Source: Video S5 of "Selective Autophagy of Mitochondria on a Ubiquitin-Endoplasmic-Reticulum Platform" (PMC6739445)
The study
The authors induce ubiquitin-dependent mitophagy in cultured mammalian cells with the drug ivermectin, and combine knockouts, inhibitors and imaging to ask how the autophagy machinery and the labelling of damaged mitochondria are coordinated.

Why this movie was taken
It follows autophagy machinery, ubiquitin and mitochondria together in a live cell. Cells express GFP-ATG13 (green; a component of the ULK complex, part of the early autophagy machinery), mCherry-ubiquitin (red) and CFP-MITO (blue; a mitochondrial marker). They are probably HEK293 cells treated with ivermectin, as in the related live imaging, but the caption for this movie does not say so. Widefield fluorescence, small cropped field. Four panels are stacked top to bottom: ATG13, Ub, MITO and the merge. The clock in the merge runs from 00:00 to 11:48, read as min:s, about 12 s per frame over 60 frames. Time zero is not stated to be the time of drug addition. No scale bar is given.

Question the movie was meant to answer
How are ATG13 and ubiquitin distributed relative to a mitochondrial fragment, and how does each signal change over time?

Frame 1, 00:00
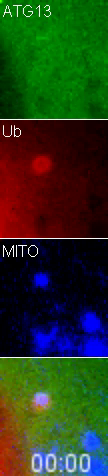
The cell has already marked one mitochondrial fragment for possible disposal, and the early autophagy machinery may already be touching it. In ubiquitin-dependent mitophagy, E3 ligases attach ubiquitin to outer-membrane proteins of a damaged mitochondrion. Adaptor proteins that bind both ubiquitin and the autophagy machinery then help bring in the ULK complex (ULK1/2, ATG13, FIP200, ATG101); NDP52 placed on mitochondria is enough to do this (PMC6642318). The complex starts formation of the membrane that engulfs the cargo on nearby ER.

Here mCherry-ubiquitin forms a small ring with a slightly dimmer centre around a compact, isolated CFP-MITO fragment, as expected if ubiquitin coats the surface while CFP-MITO fills the inside. The larger mitochondria nearby carry no such coat, and some even coincide with faint gaps in the diffuse ubiquitin, so tagging is selective for individual fragments. GFP-ATG13 is mostly spread through the cytosol, but a thin, faint streak lies along one side of the coat, at the limit of what can be told from cytosolic fluctuations. The region at one edge that is rich in ubiquitin but poor in ATG13 is probably nucleus.

Ubiquitin is therefore the far stronger mark at this fragment, but since tagging began before the movie and ATG13 may already be present, this frame cannot show which came first. The movie can test where and for how long ATG13 gathers, and what happens to the ubiquitin coat.

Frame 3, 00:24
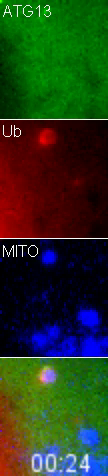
The tagged fragment is mobile, keeps its ubiquitin coat as it travels, and at 00:12 already carries a small ULK assembly. GFP-ATG13 forms a distinct punctum on the coat there, well above the fluctuations of the cytosolic signal. It sits toward the leading half of the moving fragment, so lag between channels does not account for its position. At 00:24 the panel label covers part of the site and only a weak trace can be seen beside the label, so whether the assembly persists is unknown. Since both ubiquitin and ATG13 are on the fragment within the first 12 s, the movie cannot establish that ubiquitin arrived first, only that the coat is much the stronger and more complete signal.

CFP-MITO and mCherry-ubiquitin move together away from the larger mitochondria, in steps of similar size (a little under one coat diameter) over both 12 s intervals, while those mitochondria shift little. The ubiquitin is thus held on the organelle rather than being a passing cytosolic cluster, the fragment is physically separate, and whole-field drift is ruled out. Motor transport along microtubules is a likely cause, but two steps cannot exclude cytoplasmic flow or chance motion.

The coat looks somewhat brighter and, by 00:24, stronger on one side. That could be uneven tagging, or a change in focus or orientation of the moving fragment.

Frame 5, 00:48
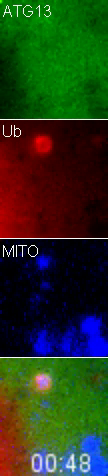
The cell keeps ubiquitin on the damaged fragment while the ULK complex seen there at 00:12 is now no more than a faint trace. By 00:48 the mCherry-ubiquitin forms a clear, nearly complete ring with a dimmer centre around CFP-MITO. The stronger side seen at 00:24 and 00:36 has partly evened out, so that asymmetry was probably at least partly orientation or focus rather than stably uneven tagging. GFP-ATG13 at the rim at 00:36 and 00:48 is only slightly brighter than the cytosol, and the panel label still overlaps the fragment's edge, so these hints are too weak either to call recruitment or to show that ATG13 has left completely.

The fragment has reversed, drifting back slightly toward the larger mitochondria with its coat intact. This weakens the case for sustained one-way transport; back-and-forth motor movement or cytoplasmic jostling fits better.

Meanwhile, an uncoated rounded mitochondrion, slightly apart from its larger neighbour at 00:24, is against it by 00:36 and stays there. Their signals merge, but widefield imaging cannot separate fusion from contact or overlap.

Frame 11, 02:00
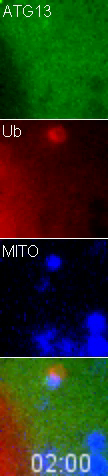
The cell repeatedly gathers small amounts of ULK complex on the tagged fragment: GFP-ATG13 puncta come and go at the rim of the ubiquitin coat. Faint rim signals at 01:00 and 01:12 give way to clearer specks from 01:24 to 01:48, about as bright as the one at 00:12, and the signal is dimmer again at 02:00. They lie at different positions around the rim, suggesting repeated weak nucleation or a turning fragment. Their return beside a moving organelle favours local recruitment over noise, probably through adaptors bound to ubiquitin.

The coat stays a near-complete ring around CFP-MITO until 01:48, so ubiquitin is continuous over this period while visible ATG13 is small and intermittent. At 02:00 ubiquitin and CFP-MITO are displaced from each other, and the faint ATG13 spot lies off the coat. If the channels were captured in sequence, fast movement explains this better than coat shedding; realignment would support that.

The uncoated rounded mitochondrion separates from its larger neighbour by 01:12, then touches or overlaps it again by 01:48, so the earlier merged signal was probably contact rather than stable fusion.

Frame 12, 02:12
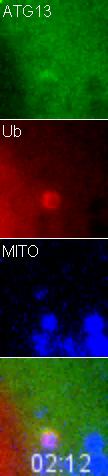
The tagged fragment makes a fast run back toward the larger mitochondria and carries its ubiquitin coat with it. It covers three to four of its own diameters in 12 s, while the large mitochondria and a faint one beside its path barely move. Only one coated fragment is visible before and after, with a similar amount of ubiquitin, so this is almost certainly the same object, although the run itself falls between frames. A directed jump of this size is more like motor-driven transport along a microtubule than the cytoplasmic jostling favoured earlier, though one run cannot identify the motor.

mCherry-ubiquitin again forms a near-complete ring around CFP-MITO, so the coat was not shed at 02:00. CFP-MITO was then displaced from ubiquitin in the direction of this run, which fits channels captured in sequence during movement.

GFP-ATG13 now forms a small cap at the rim on the trailing side, clearer than at 02:00. ULK complex at the new site suggests that it travels with the fragment or quickly reassembles there. The one-sided position may be capture lag rather than true polarity.

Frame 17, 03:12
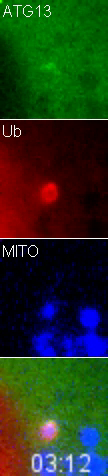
The ULK complex is gathering on one patch of the tagged fragment, but the assembly is not yet stable. GFP-ATG13 condenses from the earlier cap into a compact punctum at 02:24, is barely detectable from 02:36 to 03:00, then returns at 03:12. Both clear appearances sit on the rim facing away from the large mitochondria, where the mCherry-ubiquitin coat also bulges slightly. The fragment moved little before 02:24, so capture lag alone no longer explains the one-sided position I questioned at 02:12.

The ubiquitin ring stays sharp while ATG13 fades, so loss of focus of the whole fragment is unlikely. ATG13 may be assembling and dispersing, or a small patch may be turning out of view. Ubiquitin evidently persists without a continuously visible ATG13 signal. Dense ubiquitin could favour nucleation at the bulge by clustering adaptors, but this is a guess.

CFP-MITO remains inside the coat. The neighbouring rounded mitochondrion, still uncoated, parts from and touches its larger neighbour again, so tagging remains selective.

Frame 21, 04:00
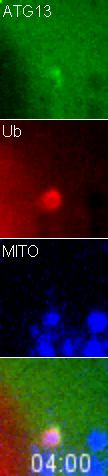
The cell now keeps ULK complex on the tagged fragment more consistently: GFP-ATG13 is visible at the rim at every time point, and by 03:24 is brighter than at 03:12. It also extends along the surface, as a short curved streak at 03:24 and a punctum with a tail following the coat at 04:00. This suggests an assembly spreading over the cargo, or several small ones sitting close together.

ATG13 changes position around the rim, including a switch to the opposite side at 03:36 and back toward the outer rim by 03:48. mCherry-ubiquitin and CFP-MITO stay aligned and the fragment barely moves after 03:24, so capture lag is an unlikely cause. The fragment may be turning, or sites may be assembling and dispersing in succession. Either way, this weakens my 03:12 picture of one fixed patch at a ubiquitin bulge.

The ubiquitin coat remains strong, with no sign that ATG13 arrival removes it.

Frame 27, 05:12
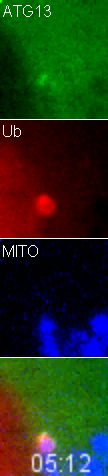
The ULK complex is now assembling at more than one place on the tagged fragment, but still intermittently. GFP-ATG13 contracts from a streak along the rim at 04:12 to one punctum at 04:24, nearly vanishes at 04:36, then returns as two puncta on opposite sides of the ubiquitin ring at 04:48. Both are brighter at 05:00, and by 05:12 only one short streak is clear. Two separated puncta at once mean that one turning patch cannot explain all the position changes. Several sites probably form around the cargo, gaining and losing ULK complex, although rotation or focus may contribute. The 04:36 gap also makes my 04:00 view of more consistent retention premature.

The mCherry-ubiquitin ring persists through the gap, so losing ATG13 does not require losing the coat. CFP-MITO from the fragment and a mitochondrion beside it repeatedly merges and partly separates, as in close contact or overlap, yet the coat does not spread to the neighbour.

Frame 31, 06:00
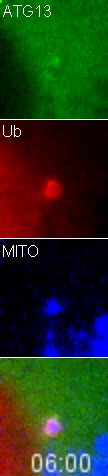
The fragment gains and then partly loses visible ULK complex again, in what looks like another assembly cycle. GFP-ATG13 condenses from the 05:12 streak into a bright cap at 05:24, the strongest so far, and splits into two puncta on opposite sides of the ubiquitin ring at 05:36. Both dim at 05:48, and by 06:00 the brighter one is at about half of the 05:24 level, though both sites can still be seen. From 05:36 the pair keeps a similar spacing while its axis swings steadily around the rim, suggesting that the fragment turns with both sites attached. The two spots could also be the edges of an ATG13 ring or sheet seen side-on. Rotation therefore deserves more weight than I gave it at 05:12, though it does not easily explain both sites dimming.

The mCherry-ubiquitin ring persists, slightly dimmer at 06:00, so some focus change is possible.

Meanwhile the fragment pulls away from its uncoated neighbour. Their CFP-MITO signals thin to a weak bridge at 05:36 and are separate by 05:48, consistent with the end of close contact, although a late fission of a thin link cannot be excluded.

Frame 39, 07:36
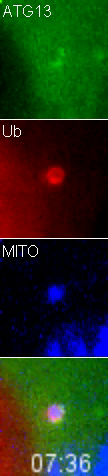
The ULK complex stays visible on the tagged fragment throughout, even while the ubiquitin coat briefly fades from view. GFP-ATG13 brightens at one point on the rim at 06:12, and its strongest signal shifts steadily around the rim through 06:48, as a turning fragment would produce.

At 07:00 the mCherry-ubiquitin ring drops to about half its brightness and CFP-MITO dims, while ATG13 weakens only slightly. At 07:12 the coat is a small faint blur, its ring lost, yet ATG13 is a bright spot lying over the cargo rather than at its edge. By 07:36 the ring is back at its former brightness. Removal and full restoration of the coat within half a minute is unlikely; the fragment probably tilted or moved out of focus, with an ATG13 patch facing along the viewing axis and remaining sharp. Focus can therefore change ubiquitin and ATG13 independently.

By 07:24 ATG13 is a tight cluster on the opposite side from 06:48, and by 07:36 a broken streak along the rim, suggesting several neighbouring sites or an uneven assembly spreading over the cargo. Local thickenings of ubiquitin coincide with ATG13 at 06:36 and 07:24, which modestly revives the idea that dense ubiquitin favours recruitment.

The fragment moves farther from the mitochondria, supporting separation. A small ubiquitin punctum without clear CFP-MITO drifts away nearby from 06:36 to 07:00; its origin is unknown, so it is not evidence of coat shedding.

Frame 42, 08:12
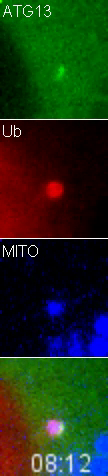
The ULK complex stays on the tagged fragment and changes from separate sites to one compact, brighter patch. The broken GFP-ATG13 streak of 07:36 becomes two arcs at 07:48, and at 08:00 these lie on nearly opposite sides of the coat, one already weaker. By 08:12 a single short, bright streak sits on the side facing the large mitochondria. The sites may have merged, one may have grown as the other dispersed, or a curved assembly may have turned edge-on so that its signals overlap. Brightening alone therefore does not prove that more ULK complex arrived.

The mCherry-ubiquitin coat loses its dimmer centre at 08:12 without fading or clearly shrinking. A tilt or focus shift toward the coat's upper or lower surface explains this more simply than ubiquitin entering the mitochondrion. CFP-MITO is still present, so there is no sign of cargo breakdown.

The fragment shifts back toward the mitochondria by 08:00, carrying its coat, but stays separate from them.

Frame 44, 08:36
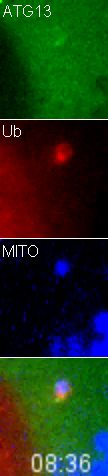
The tagged fragment accelerates away from the large mitochondria, taking its ubiquitin coat along while its visible ULK assembly weakens. It shifts about half a coat diameter by 08:24, then about one and a half diameters by 08:36, while the large mitochondria stay put. This probably reflects another motor-driven run.

At 08:24, the single GFP-ATG13 streak gives way to two puncta on opposite sides of the coat, and the mCherry-ubiquitin signal regains a dimmer centre but becomes about 40% fainter. These changes favour a turning or refocused fragment whose ATG13 signals overlapped at 08:12 over a true merger of sites, although renewed assembly is possible.

By 08:36, the coat has partly regained its brightness but only a weaker ATG13 streak remains on the trailing side, and ubiquitin is strongest there too. ATG13, ubiquitin and CFP-MITO lie in that order along the path, as expected for sequential capture during motion, so the ATG13 position is unreliable. Motion blur may add to its dimming, so real ULK loss is uncertain. The cargo remains coated and intact.

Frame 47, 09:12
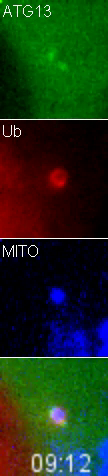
The fragment reverses direction and still carries its ULK complex, so the dimming at 08:36 was probably motion or orientation rather than real ULK loss. By 08:48 GFP-ATG13 is bright again, as an arc on the side facing away from the large mitochondria and a punctum opposite. At 09:00 the arc is brighter and the second site weaker, and by 09:12 the arc has shrunk to a punctum of nearly the same brightness as its partner across the coat. The arc follows the cargo's curvature, suggesting ATG13 covers a stretch of surface rather than a point. The changing axis fits a turning fragment, but unequal brightness leaves room for sites gaining and losing ULK complex independently.

The fragment runs outward until 08:48, then returns toward the large mitochondria by about one coat diameter per frame. Such reversals are typical of cargo carrying opposing microtubule motors, though none is labelled here.

The mCherry-ubiquitin ring persists around CFP-MITO of similar extent, so sustained if fluctuating ATG13 recruitment has visibly removed neither coat nor cargo. CFP-MITO is displayed near its maximum, so a modest loss of matrix signal would not show.

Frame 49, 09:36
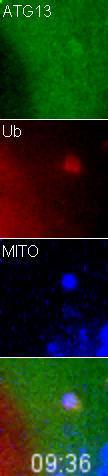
The visible ULK assembly weakens again on a coated fragment that changes course. GFP-ATG13 goes from two puncta at 09:12 to one on the rim facing the nucleus-like region at 09:24, then a faint patch at 09:36. The first step could be a turn that overlaps the two sites or the loss of one.

The fragment's approach to the large mitochondria ends: it slides mostly sideways by 09:24, then moves away from them by only about a third of a coat diameter. At 09:36 ATG13, ubiquitin and CFP-MITO again lie roughly in sequence, as at 08:36, so a brief movement during capture may have spread the ATG13, but the small net displacement makes fast motion a weaker explanation than it was then. CFP-MITO is bright and compact, which argues against simple defocus of the whole fragment. True ULK dispersal, or a site turned out of view, therefore remains possible.

The mCherry-ubiquitin ring dims at 09:24, then looks filled and uneven at 09:36. Tilt or motion could explain this, and ubiquitin clearly remains on the cargo while ATG13 becomes faint.

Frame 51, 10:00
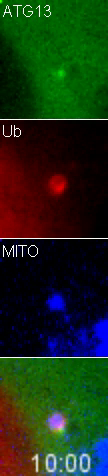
The fragment loses its visible ULK assembly briefly, then regains one compact site with the coat still in place. At 09:48 it has again moved little and its mCherry-ubiquitin ring is sharp, yet GFP-ATG13 is only a faint smear beside the rim. Motion blur or defocus of the whole fragment therefore cannot easily explain the dimming that began at 09:36. Real ULK dispersal, or the ATG13 site turning out of focus, is more likely.

By 10:00 a bright ATG13 punctum sits on the rim although the fragment has just moved by more than one coat diameter toward the nucleus-like region. The punctum lies toward the leading side, not behind as at 08:36, so lag between channels does not account for its position. The ubiquitin coat is also brightest near that site, again consistent with dense ubiquitin favouring recruitment, though a tilted coat could look the same.

Ubiquitin thus outlasts another ATG13 low point, and CFP-MITO remains compact, with no visible sign of cargo breakdown.

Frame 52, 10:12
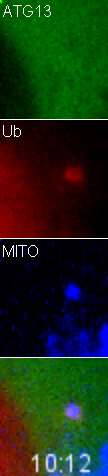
The fragment loses its visible ULK assembly again: the bright GFP-ATG13 punctum of 10:00 has gone within one 12 s step, leaving nothing clear above the cytosolic signal. Over the same step the fragment reverses and moves about one coat diameter away from the nucleus-like region, sliding past the large mitochondria rather than toward them. Another switch between opposing motors would explain this.

The mCherry-ubiquitin coat travels along but becomes dimmer, uneven and without a clear central gap, while CFP-MITO stays bright and compact. Ubiquitin and CFP-MITO nearly coincide, so lag between those two channels is small, although ATG13 could have been captured while the fragment was still moving. Because the coat also weakens, a tilt or focus change may hide some ATG13, making this a less convincing case of real dispersal than 09:48, when the ring was sharp. Nor is the dimmer coat evidence of deubiquitination; persistent dimming after the ring sharpens would be needed.

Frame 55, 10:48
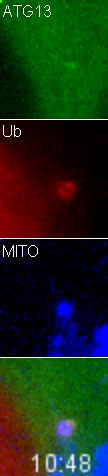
The ULK complex returns to the fragment twice in this interval, but at different rim positions and with a low point between. A weak GFP-ATG13 punctum appears at 10:24 on the side facing the nucleus-like region, where ubiquitin is also strongest. Nothing clear remains at 10:36, and by 10:48 a short ATG13 streak lies on roughly the opposite side. Renewed assembly at another site or a turning fragment could each explain this.

The 10:36 gap is not good evidence of dispersal, because the fragment is moving, the coat is dim and CFP-MITO is displaced ahead of ubiquitin. By 10:48 the mCherry-ubiquitin ring is open-centred again but only partly brighter, still about 30% below its level at 10:00. The whole diffuse mCherry signal has also fallen by nearly a quarter since the start, probably through bleaching. Tilt or focus remains the simplest reason for the coat's drop since 10:00, but this interval does not by itself exclude some loss of ubiquitin.

The fragment moves toward the level of the large mitochondria, then toward the nucleus-like region. Faint CFP-MITO from out-of-focus mitochondria reaches close to it, yet ubiquitin stays confined to the fragment, whose CFP-MITO remains compact.

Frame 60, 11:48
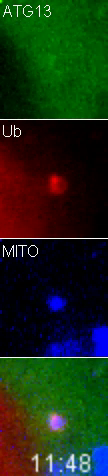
The fragment gains and loses visible ULK complex to the end of the movie. GFP-ATG13 is faint at 11:00, a clear punctum on the rim facing the nucleus-like region at 11:12, weak at 11:24, then a curved streak about as long as the coat is wide at 11:36, on the side nearer the large mitochondria. By 11:48 only a faint trace remains.

The 11:24 low coincides with a dim coat and with CFP-MITO displaced from ubiquitin, so motion or focus may explain it. At 11:48 mCherry-ubiquitin is bright again, close to its early level once the general fading of mCherry is considered, so the dim coat from 10:12 to 11:24 was probably tilt or focus rather than deubiquitination. With CFP-MITO also compact, ULK dispersal or a turn of the site out of focus is the likelier cause of the final ATG13 low. The coat's brightest patch overlaps one end of the 11:36 streak but persists at 11:48 with little ATG13, so dense ubiquitin alone does not sustain visible recruitment.

Over nearly 12 min, ubiquitin is thus present from start to finish and outlasts repeated ATG13 appearances, but because ATG13 was already on the fragment by 00:12, the movie does not show which arrived first. The fragment, still moving back and forth, remains coated and intact; neither engulfment nor degradation can be judged from these markers.

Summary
In ubiquitin-dependent mitophagy, ubiquitin on a damaged mitochondrion's surface helps adaptors recruit the ULK complex, which starts autophagosome formation. Here, one compact CFP-MITO fragment already carries a ring-like mCherry-ubiquitin coat at 00:00, while neighbouring mitochondria lack one. GFP-ATG13 is mostly diffuse, with a doubtful trace on the rim at 00:00 and a distinct punctum at 00:12. Later rim signals are weak until 01:24, when a punctum of similar brightness returns, and ATG13 forms a small cap at 02:12.

ATG13 then comes and goes: a punctum at 02:24, near absence from 02:36 to 03:00, and a mostly visible but fluctuating presence from 03:12 to 09:24, with a low at 04:36, paired sites at 04:48 and 05:36 and its strongest signal at 05:24. After that it alternates between puncta or streaks and faint traces, ending almost undetectable at 11:48. The coat is present throughout but fades briefly at 07:00 to 07:12, while ATG13 stays bright, and is dim from 10:12 to 11:24 before recovering. The fragment moves back and forth, including a fast run at 02:12, probably on microtubules, and keeps its coat and compact CFP-MITO. Neither engulfment nor degradation can be judged.

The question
Partly answered. Ubiquitin surrounds the fragment as a ring, whereas ATG13 occupies puncta or arcs at its rim. Ubiquitin persists through ATG13 lows (02:36 to 03:00, 04:36, 09:48, 11:48), while ATG13 rises and falls repeatedly, as 02:24 to 03:12, 04:24 to 05:00 and 10:00 to 10:12 show. In other ivermectin-treated cells ATG13 also joined and left targeted mitochondria several times, interpreted as successive phagophore nucleation on parts of the surface not yet covered by LC3 membrane (PMC8143212).

The greater persistence of ubiquitin is clear for this fragment. The order of arrival is not, because the coat predates the movie and ATG13 is visible by 00:12. True assembly and disassembly are also uncertain, because rotation, focus and fast movement (07:12, 08:36) alter either signal; lows with a sharp coat (02:36 to 03:00, 09:48) are the best evidence for dispersal. When ubiquitin began to accumulate, the fragment's eventual fate and how typical its ubiquitin behaviour is remain unknown.

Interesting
First, ATG13 often occupies two opposite sites whose axis changes (05:36 to 06:00, 08:24 to 09:12). These could be separate initiation sites on a turning fragment, or the edges of one curved assembly. Paired signals are clear, but their structure is uncertain. Fast 3D super-resolution with ER, WIPI2 and LC3 markers could distinguish these and show whether new sites avoid covered surface.

Second, ATG13 tends to lie where the coat is thicker: in 25 of 38 frames with clear ATG13 from 02:12 on, the brightest part of the coat was within 45 degrees of it, against about a quarter expected for random angles. Successive frames are not independent, tilt could brighten both markers, and a bright ubiquitin patch at 11:48 has little ATG13. Dense ubiquitin may therefore favour recruitment without sustaining it; confidence is moderate for the association and low for the cause. Imaging ATG13 with adaptors such as NDP52 or optineurin, then removing or acutely inhibiting them, would test this.

Third, the fragment touches or overlaps a neighbour (03:36, then on and off from about 04:24 to 05:24), yet the coat does not spread. This may mean that tagging stays local or that the membranes never fused. Non-spread is fairly clear; its cause is not. Photoactivated matrix and outer-membrane markers would test exchange.

